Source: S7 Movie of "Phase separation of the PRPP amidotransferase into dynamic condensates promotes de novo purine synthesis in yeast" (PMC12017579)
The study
The authors work on Ade4, the budding yeast (Saccharomyces cerevisiae) PRPP amidotransferase, the rate-limiting enzyme of de novo purine synthesis. They film where the protein is in living cells with and without purine bases such as adenine in the medium, and test what controls its distribution.

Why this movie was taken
It is part of the basic description of Ade4 localization, a close look at short time scale, and a further example of an experiment shown in a main figure. Ade4 is tagged at its C terminus with the monomeric green fluorescent protein mNeonGreen (mNG). The cells were chosen because they carry Ade4-mNG particles; the caption does not state the medium, but it is probably without adenine. Single panel, inverted grayscale: darker means more mNG fluorescence. One z-plane only, not a projection, so signal above or below the plane is not captured. One frame per second, printed clock 0 to 29 s. Scale bar 5 µm.

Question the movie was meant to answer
How does the Ade4-mNG signal inside the cells behave from second to second, if it changes at all?

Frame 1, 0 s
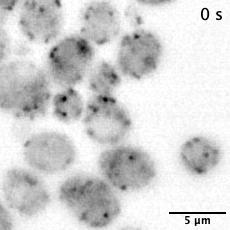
These budding yeast make purines de novo through Ade4, the cytosolic enzyme that commits PRPP to the pathway by using glutamine to convert it to phosphoribosylamine. From other work, purine nucleotides restrain this step by feedback inhibition, and external adenine represses the pathway's genes, so cells without purine bases depend on Ade4 most. The mNG tag reports where the enzyme is, not how active it is. The movie asks whether enzyme gathered into particles stays put, moves, or assembles and disperses within seconds.

At the start, Ade4 is split between a dispersed cytosolic pool, seen as even grey signal, and concentrated particles, from none or a few faint ones to several strong ones per cell in this plane. Many particles lie in the cytoplasm near the cell edge, and one cell has a paler interior ringed by signal, probably a vacuole that excludes the enzyme and confines particles to the surrounding cytoplasm. Most are dots near the resolution limit, so their true size is unknown; the larger patch in one upper cell could be one assembly or several crowded together. Cells differ in both pools, partly because one optical plane misses particles above and below. Many small assemblies fit cells probably lacking adenine, but a single frame cannot distinguish fluid condensates, solid aggregates or enzyme bound to a membrane.

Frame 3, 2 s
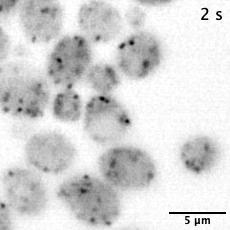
The Ade4 particles are moving through the cytoplasm quickly enough that most cannot be matched one to one after a second, while the cells themselves stay in place. In the isolated cell, a few particles become several well-separated ones at 1 s, then are mostly crowded along one edge at 2 s. The shifts follow no shared direction, so passive diffusion in a stirred cytoplasm is more likely than transport along a track.

The strong patch in the upper cell gives way to separate smaller spots, which favours several crowded particles over one large assembly, though breakup is possible. The small budding-sized cell loses its two strongest spots between 1 and 2 s. They probably left the focal plane, but dissolution cannot be excluded from one plane.

Not all enzyme is equally mobile: in the vacuole-bearing cell, a pair of particles stays near the same edge throughout, perhaps confined between vacuole and cell surface. That persistence argues against all particles dispersing within a second.

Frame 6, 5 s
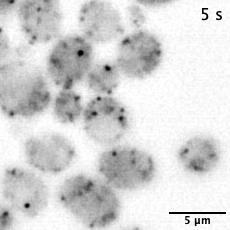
Ade4 particles differ in mobility even within one cell. In the oval upper cell, a strong round particle comes into view at 3 s and then shifts by only about 0.2 µm through 5 s, while the weaker spots around it rearrange every second. The small cell just below also keeps one particle at its shoulder from 2 to 5 s. Greater size, crowding by organelles or tethering could each slow a particle, and the movie cannot separate them. Their persistence argues against wholesale assembly and dispersal within a second.

In the vacuole-bearing cell, the pair at the top edge separates by 4 s, so its closeness was probably chance crowding, whereas signal at the side edge persists. Particles there stay in the cytoplasm around the pale vacuole.

A strong particle appears in the lower-left cell between 4 and 5 s with no obvious loss of dispersed Ade4. It more likely drifted into focus than assembled, though one plane cannot prove this.

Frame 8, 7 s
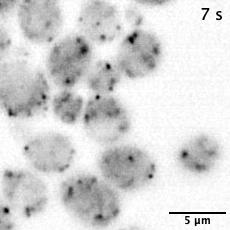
Ade4 particles keep wandering through the cytoplasm, and even the slow ones are only temporarily slow. In the oval upper cell, the strong round particle holds its place through 6 s, then by 7 s a broader, less sharp patch lies about 0.4 µm closer to the cell edge. The particle probably moved and met neighbours or left focus, so it was not firmly anchored. The shoulder particle of the small cell just below also fades from view by 6 s. In contrast, a strong particle at the top of the other small cell, the one nearest the upper right cell, moves only 0.15–0.25 µm per second, and one at the top edge of the vacuole-bearing cell stays within a few tenths of a micrometre, so local confinement or tethering remains possible there.

In the upper right cell, two particles about 1.3 µm apart at 6 s are replaced by a touching pair at 7 s. This could be a close encounter, but fusion is not shown.

The lower-left cell's strong particle can probably be followed to the cell edge at 6 s, about 0.3 µm away, and weakens there by 7 s, while a sharp one appears at the edge of the pale oval cell. Neither cell's dispersed Ade4 visibly changes, so movement through the focal plane remains likelier than dissolution or assembly, though one small particle might alter that pool too little to see.

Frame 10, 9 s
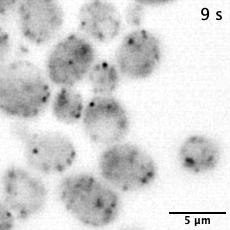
Ade4 particles are moving in depth as well as sideways, which explains many of their apparent losses. The particle at the top edge of the vacuole-bearing cell is missing at 8 s, then an equally sharp one lies about 0.8 µm away at 9 s. This is probably the same particle leaving and re-entering the focal plane, though it could be a neighbour; either way, my earlier suggestion that it is locally confined is weakened.

In the oval upper cell, the broad patch becomes one compact, strong particle at 8 s and a wide, faint disc at 9 s, in almost the same place. Defocus explains this better than rapid condensation and loosening. In the small cell nearest the upper right cell, the strong particle remains in focus and moves only about 0.3 µm, so confinement or tethering is still possible there.

In the upper right cell, the touching pair gives way to one particle no stronger than before, so fusion gains no support.

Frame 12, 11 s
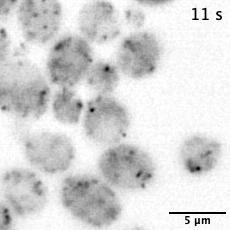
Ade4 particles keep redistributing without visibly fusing. In the oval cell below the vacuole-bearing one, two particles at the edge stay close through 10 s, but by 11 s the same region holds at least three separate spots. Close contact for a second therefore does not commit them to merging, although new arrivals from outside the plane could account for the extra spot.

The strongest particles remain the easiest to follow. The one in the small cell nearest the upper right cell shifts by roughly 0.3 µm and then less, while the one in the vacuole-bearing cell moves inward by about 0.7 µm and then slows. Larger assemblies would diffuse more slowly, but brightness alone does not establish size.

The pale oval cell loses nearly all its distinct particles from this plane by 11 s, while several sharp ones appear in the upper left cell. These opposite changes, with no clear shift in either cell's dispersed Ade4, fit movement in depth better than a shared metabolic response; local dissolution or assembly remains possible.

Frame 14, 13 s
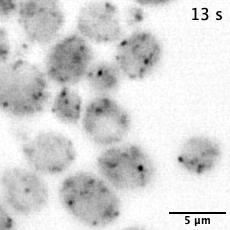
Ade4 particles move in fits and starts, and those gathered together often come apart. The strong particle of the small cell nearest the upper right cell barely shifts by 12 s, then lies about 0.65 µm further across the cell at 13 s, so my suggestion that it is confined or tethered is weakened. A brief pause is enough to explain its earlier stillness.

In the isolated cell, a crowded group at the edge at 11 s gives way to two strong particles about 1.4 µm apart, then 1.9 µm. If these came from that group, its members had not fused.

The oval cell below the vacuole-bearing one gives the opposite picture: its several edge spots are fewer by 12 s, and one strong round particle lies nearby at 13 s. That could be merging, but overlap or a larger particle entering focus fits equally well.

Sharp particles in the upper left cell largely vanish, while its dispersed Ade4 looks little changed, again consistent with movement in depth.

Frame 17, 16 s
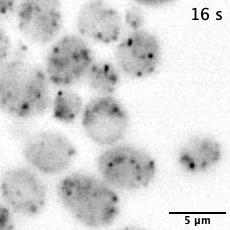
Ade4 particles take irregular, back-and-forth steps, as expected of passive wandering in a crowded cytoplasm. In the upper right cell, one strong particle near the edge can probably be followed throughout: it shifts by roughly 0.6, 0.4 and 0.2 µm, partly doubling back, so this assembly lasts for at least 3 s.

In the small cell nearest the upper right cell, the strong particle is gone at 14 s, and an equally strong one lies nearby at 15 s. In the vacuole-bearing cell, a particle strengthens and fades almost in place, within a crescent of cytoplasm beside the vacuole. Movement through focus explains both better than rapid assembly and dissolution.

The oval cell's strong round particle barely moves by 14 s, then gives way to weaker spots that form an arc by 16 s. Lasting fusion therefore gains no support; the arc may follow an organelle surface, though none is labelled. In the oval upper cell, a dense patch at 15 s likewise resolves into separate spots, favouring transient crowding, although breakup remains possible.

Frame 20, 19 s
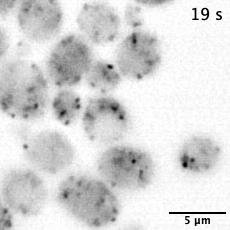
Ade4 particles can vanish from most of one cell's plane while strong ones persist next door. The oval upper cell loses nearly all its distinct spots between 16 and 17 s, and only weak ones are seen through 19 s. So many independent particles leaving focus together is less expected than a single loss, which makes dissolution a candidate. Against it, the same cell faded nearly as much between 8 and 9 s and had recovered by 15 s, and its dispersed Ade4 shows no clear rise as the spots go; particles blurred above or below would look the same.

Stillness and wandering occur side by side. In the oval cell below the vacuole-bearing one, an interior particle in view since 16 s stays within about 0.1 µm while the spots around it rearrange, so it may be held by something unlabelled. The strong particle in the small cell nearest the upper right cell takes steps of roughly 0.3, 0.4 and 0.25 µm that partly double back, as in passive wandering. The pale oval cell's lone particle, in view from 17 s, shifts about 0.5 µm to the cell edge and then slows, perhaps because the cell boundary limits it.

In the vacuole-bearing cell, a band in the cytoplasmic crescent at 18 s gives way to two spots about 1 µm apart at 19 s, consistent with crowding or motion blur rather than lasting fusion.

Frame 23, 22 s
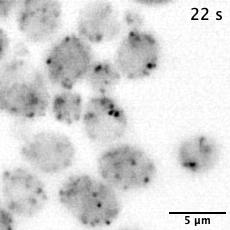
Ade4 particles crowd together and separate again without lasting fusion. In the vacuole-bearing cell, two spots give way to one strong patch at 20 s and a single round particle at 21 s, which looks like merging. By 22 s, two touching particles and a third beside them occupy the same cytoplasmic crescent. Overlap within the resolution limit explains this best, although splitting or an arrival from another depth is possible.

The oval upper cell regains spots at its top edge by 20 to 21 s, and a strong particle at its side by 22 s. This weakens my dissolution suggestion: particles probably left focus and returned, though reassembly cannot be excluded.

The small cell nearest the upper right cell keeps a strong particle, probably the same one, which takes steps of roughly 0.8, 0.5 and 0.4 µm and partly doubles back. In the oval cell below the vacuole-bearing one, by contrast, the interior particle remains within about 0.15 µm, so its stillness has outlasted a brief pause. The pale oval cell's edge particle disappears by 21 s, so the boundary did not hold it in view.

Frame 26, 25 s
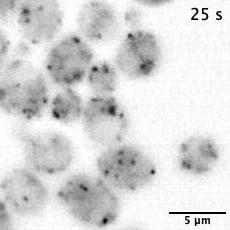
Most Ade4 particles keep wandering, but the interior particle in the oval cell below the vacuole-bearing one still stays almost in place. It remains within about 0.1 µm from 22 to 25 s while spots around it rearrange, and it has held the same site since 16 s. A stay of 9 s makes tethering or trapping, perhaps against an unlabelled organelle, more likely for a minority of assemblies than a chance pause.

Pausing and sudden movement alternate elsewhere. In the oval upper cell, what is probably one particle takes two short steps at the side edge, then shifts roughly 0.9 µm along it by 25 s and weakens. The strong particle in the small cell nearest the upper right cell steps about 0.4 µm by 23 s, then slows to 0.1–0.15 µm.

In the vacuole-bearing cell, the three crowded particles give way to a stacked pair, a blurred patch, and then one strong spot with a weaker one beside it, all within the same crescent. Merging remains possible, but earlier patches there separated again, so overlap and defocus are likelier.

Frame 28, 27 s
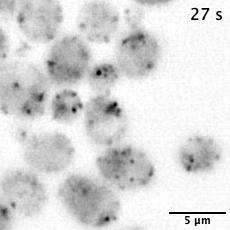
Most Ade4 particles still wander and change depth, but a few keep their place. In the oval cell below the vacuole-bearing one, an interior particle stays within about 0.1 µm through 27 s, as does a fainter one nearby, while edge spots rearrange. Such stillness strengthens the case for tethering or trapping of a minority, although nothing here identifies an anchor.

In the vacuole-bearing cell, the strong spot becomes round and very intense almost in place at 26 s, as if its members had merged, but by 27 s the same cytoplasm holds a cluster of separate spots. Crowding, or a particle passing through focus beside its neighbours, again explains this better than stable fusion, though rapid splitting is possible.

The small cell nearest the upper right cell keeps its strong particle, probably the same one, which resumes steps of about 0.4 µm. In the other small cell, a strong particle at one edge gives way to one about 1.6 µm away, more likely a different particle than a single leap.

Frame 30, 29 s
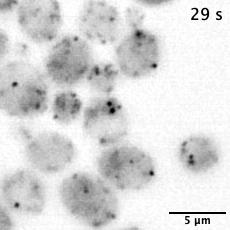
Ade4 particles end the movie as they began, as discrete assemblies, most of them wandering through the cytoplasm. Roughly as many strong particles are in view as at the start. The dispersed signal has become some 10–18% weaker in nearly every cell, and total signal falls too, so photobleaching explains this better than enzyme moving into particles. In the vacuole-bearing cell, the crowded cluster gives way to one dominant spot at 28 s, then two strong particles about 0.6 µm apart beside a weaker one. They again resolve within the same crescent, so lasting fusion gains no support.

A minority still hold position: the interior particle of the oval cell below shifts by only about 0.1 µm per second and has now stayed within about 0.3 µm for 13 s, and one at that cell's edge sharpens without moving over these 2 s. A fainter spot in the same cell has kept its place in nearly every frame since the start. Tethering or trapping is the likeliest reason, though no anchor is visible. In the small cell nearest the upper right cell, the long-followed strong particle weakens by 29 s and a fainter spot remains about 0.2 µm away, probably the same particle leaving focus.

Mostly stable assemblies, moving passively in three dimensions, would explain these rapid changes. One plane cannot exclude local exchange of enzyme, and the movie does not show whether particles alter Ade4 activity.

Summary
Ade4 is the cytosolic enzyme that commits PRPP to purine synthesis. In these cells it is divided between a dispersed pool and small particles, in proportions that differ from cell to cell. Throughout the 29 s, most particles wander rapidly through the cytoplasm. Those that can probably be followed take irregular steps of about 0.1–0.9 µm per second, often doubling back, which fits passive motion better than directed transport. Particles also enter and leave the focal plane: the oval upper cell loses nearly all its distinct spots at 16–17 s but regains strong ones by 22 s. Beside the vacuole of one cell, particles repeatedly crowd into one patch and resolve again (19–22 s, 26–29 s), so lasting fusion has no support. A few stay nearly still, notably an interior particle in the oval cell below (16–29 s). The number of strong particles in view does not shift. The dispersed signal dims by 10–18% in nearly every cell, most likely from photobleaching because total signal falls too. Enzyme activity was not measured.

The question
The movie answers this partly. It clearly shows that Ade4-mNG signal is not static: particle positions change within one second from the start (0–2 s), and the patterns at 0, 7, 13, 22 and 29 s differ in nearly every particle-bearing cell while the cells stay in place. Particles also persist. A strong particle has another strong spot within 0.6 µm one second later in about two thirds of cases, against about a quarter for frames 10–15 s apart, and single ones can probably be followed for several seconds (13–16 s, 15–28 s). The best reading is mobile, mostly lasting assemblies rather than wholesale assembly and dispersal each second. Companion movies of the same study agree: particles form within about 15 minutes of adenine removal, are largely lost 7–13 minutes after adenine is added, and remain for 19 minutes in a mock treatment. With one plane and one frame per second, this movie cannot separate defocus from dissolution, or overlap from brief fusion, and identities across frames are often uncertain.

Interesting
First, the oval cell below the vacuole-bearing one holds an interior particle within about 0.3 µm during 16–29 s, while a mobile particle in a small cell nearby wanders over more than 1 µm. A fainter spot in the same oval cell keeps its place in nearly every frame from 0 to 29 s. These could be tethering or trapping sites, or the faint one an immobile body of another kind. Stillness is well supported, an anchor is a guess. Organelle markers and fast volumetric tracking would test it.

Second, particles beside the vacuole meet repeatedly yet separate (22, 29 s), and strong signal keeps returning to one pocket of the crescent, within about 0.5 µm, in most frames from 14 to 29 s. The pocket may confine them, and they may have solid-like or protected surfaces or simply overlap in depth. I am moderately confident that they do not fuse lastingly. Fast 3D super-resolution imaging could resolve contacts, and photobleaching single particles would test enzyme exchange.

Third, the dispersed level alone does not predict particles. The pale oval cell often has few (13, 22, 29 s) but shows sharp ones at 7–10 s, and the lower-left cell, with equally weak dispersed signal, carries strong ones at 5–7 s. A simple concentration threshold is therefore not evident, and cell state or sampling by one plane may matter more. Confidence is low. Titrating Ade4 expression and counting particles in whole-cell volumes would test this.

